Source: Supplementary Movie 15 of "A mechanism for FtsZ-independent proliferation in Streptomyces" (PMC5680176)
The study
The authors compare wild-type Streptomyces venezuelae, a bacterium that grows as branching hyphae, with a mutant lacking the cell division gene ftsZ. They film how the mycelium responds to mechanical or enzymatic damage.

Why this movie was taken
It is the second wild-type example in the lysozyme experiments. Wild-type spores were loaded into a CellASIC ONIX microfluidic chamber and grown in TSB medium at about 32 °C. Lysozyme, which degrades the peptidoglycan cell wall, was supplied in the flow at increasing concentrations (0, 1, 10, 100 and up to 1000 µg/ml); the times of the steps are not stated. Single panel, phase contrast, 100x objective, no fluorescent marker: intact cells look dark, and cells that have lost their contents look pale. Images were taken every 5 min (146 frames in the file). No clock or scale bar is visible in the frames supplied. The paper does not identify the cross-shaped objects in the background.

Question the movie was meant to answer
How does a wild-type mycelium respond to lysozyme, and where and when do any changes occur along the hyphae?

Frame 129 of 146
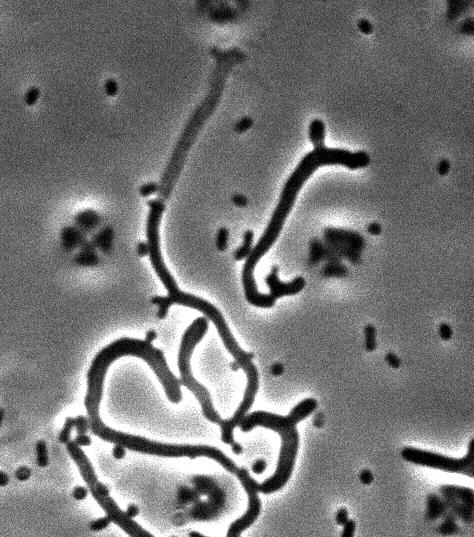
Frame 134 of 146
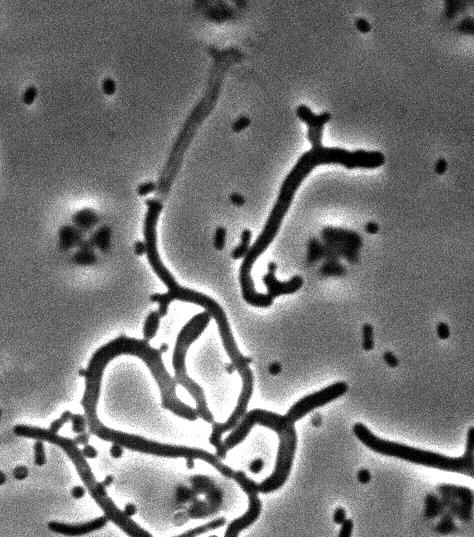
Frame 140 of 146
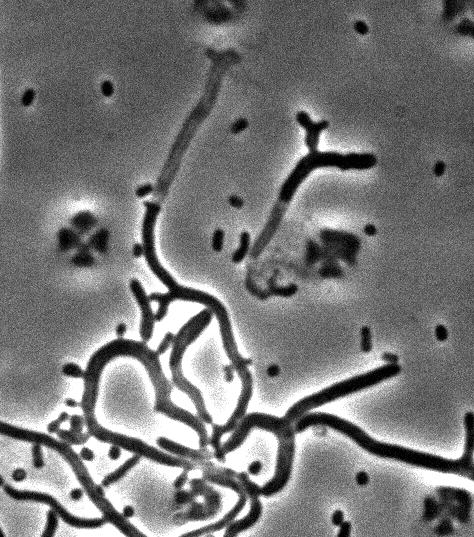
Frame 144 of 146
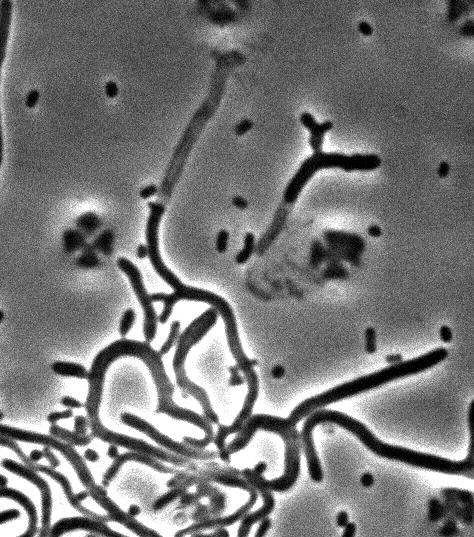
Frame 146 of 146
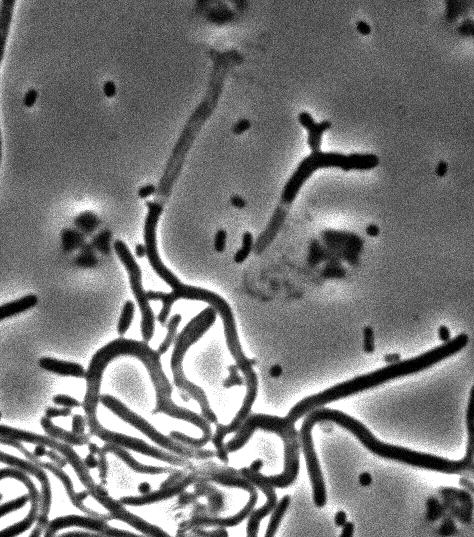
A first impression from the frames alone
A still-dense germling recoils and stops growing before any part empties, and its surviving end stays arrested. The notes place recoil of the whole germling one frame after frame 134, while neighbours keep extending. In the sheets it is still dense at frame 137, and the straight stretch is empty by frame 140. The arm and fork remain dense but do not extend to frame 146. Shrinkage without emptying suggests partial loss of turgor through a small leak. Its spread across the later seal suggests that the compartments were hydraulically linked or responded together. Density therefore does not prove that a remnant is alive and pressurised.

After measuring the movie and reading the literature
Hypha deflates minutes before one part empties
In one wild-type germling under lysozyme, the whole cell shrank within a five-minute interval and stopped growing while still full; about 20 minutes later only its base emptied, and the end that stayed full did not grow again before the film ended.

The observation holds, for one germling. With the film stabilised on neighbouring ungerminated spores, the central germling extends until frame 134, recoils as a whole by 135, and hardly changes until its base turns pale at 139. The arm shortens 5.5%, the fork branch 7% and the trunk 4%; width falls about 7% distally and 11% basally, while every part stays dark. The arm and fork, which had been advancing about 3 px per frame, then do not extend for 55 min. A neighbouring tip grows straight through, so drift, focus or a general medium change is unlikely.

What this means is inferred. Shortening and narrowing together, with immediate arrest, fits a fall in turgor. No turgor or membrane reporter was used, and regrowth was not tested. Whether the fall was complete is open: the trunk path changed little when the base burst, but the hook edges moved another 2-4 px, and width beside the boundary rose slightly afterwards. Paling and halo changes could cause both.

The order is not general. The other lysis event examined in this movie shows no recoil beforehand. Of five other movies, three show recoil and arrest of still-dark hyphae before they pale. Movie 28 is the clearest wild-type case. In Movie 27 a branch recoils and stays dark about 20 min, but a short trunk piece at its base pales in the recoil frame. Movie 18, the ftsZ mutant, was judged from overlays only. Movies 14 and 30 show slow fading without recoil.

The unusual part is reach: both sides of the later boundary shrink, one empties, the other stays dark and arrested. None of the five other movies repeats this, and in Movie 28 the adjoining arm kept its width. A permeable cross-wall, a lumen that sealed between 135 and 139, and two independent injuries all remain possible; no septum could be resolved beforehand. Permeable cross-walls are reported in S. coelicolor and putative septal junctions in S. albus, so no new principle is needed.

The source paper states the nearest result: some ftsZ colonies stop growing as if turgor was lost yet remain phase dark. Leakage without loss of darkness is also known in E. coli. What remains new is one measured wild-type case that crosses a later boundary. It cautions against reading darkness as proof of pressure; it does not show that this remnant was dead.

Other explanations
Two compartments damaged independently within one 5 min interval (about 20%): not excluded; both are in the same lysozyme, though no neighbour responds then.
Elastic pull from one contracting compartment (about 8%): could move the distal end, but does not predict that the distal arm, branch and trunk also narrow or shorten 5-7% and that tips stop.
Regulated arrest of a living compartment (about 7%): does not by itself explain passive shrinkage.
Field-wide osmotic change (about 3%): neighbours grew through the interval without recoil.
Drift, tilt or focus (about 3%): spores fixed, neighbours unchanged, germling parts move in opposite directions.
Distal part regained some turgor after 139 (cannot be excluded): width beside the boundary rose about 0.5 px. Against: arm and branch length did not recover. A phase-contrast edge effect is an alternative.

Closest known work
PMC5680176 (source, opened in passages) is nearest: growth arrest as if turgor was lost, with darkness retained, in ftsZ colonies. Left as new: measured in one wild-type germling, on both sides of a boundary that later confined emptying.
PMC3869158 (opened): some E. coli leak GFP after hypo-osmotic shock but stay phase dark; same split between leakage and density, different organism and cause.
PMC8372035 (opened): untreated E. coli shrink about 7% in 500 mM sorbitol; strain size only.
PMC4909990 (opened): S. coelicolor FRAP, 71% of cross-membranes with wall material were permeable; no lysis test.
PMC7541840 (opened): putative septal junctions in 4 of 8 S. albus vegetative septa; structure only.
PMC9722847 (not opened): gated septal junctions in Nostoc.
None found in five searches reports this event.

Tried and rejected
Whole-image correlation was unreliable as hyphae grew, and a similarity fit failed after 138 when a hypha pushed a fiducial spore; spore fiducials replaced both. Calibrating full turgor loss on the top compartment lysed at 127 failed in path tracing, so those numbers are unused. Mask areas flicker with an attached spore and are unused. Basal lengths after 139 are unreliable because the pale wall crosses the threshold. Recoil as a general step before lysis was rejected: absent in Movies 14 and 30 and in the other Movie 15 event examined. My earlier statement that tension had already gone before bursting was dropped: hook edges moved further at 139-140.

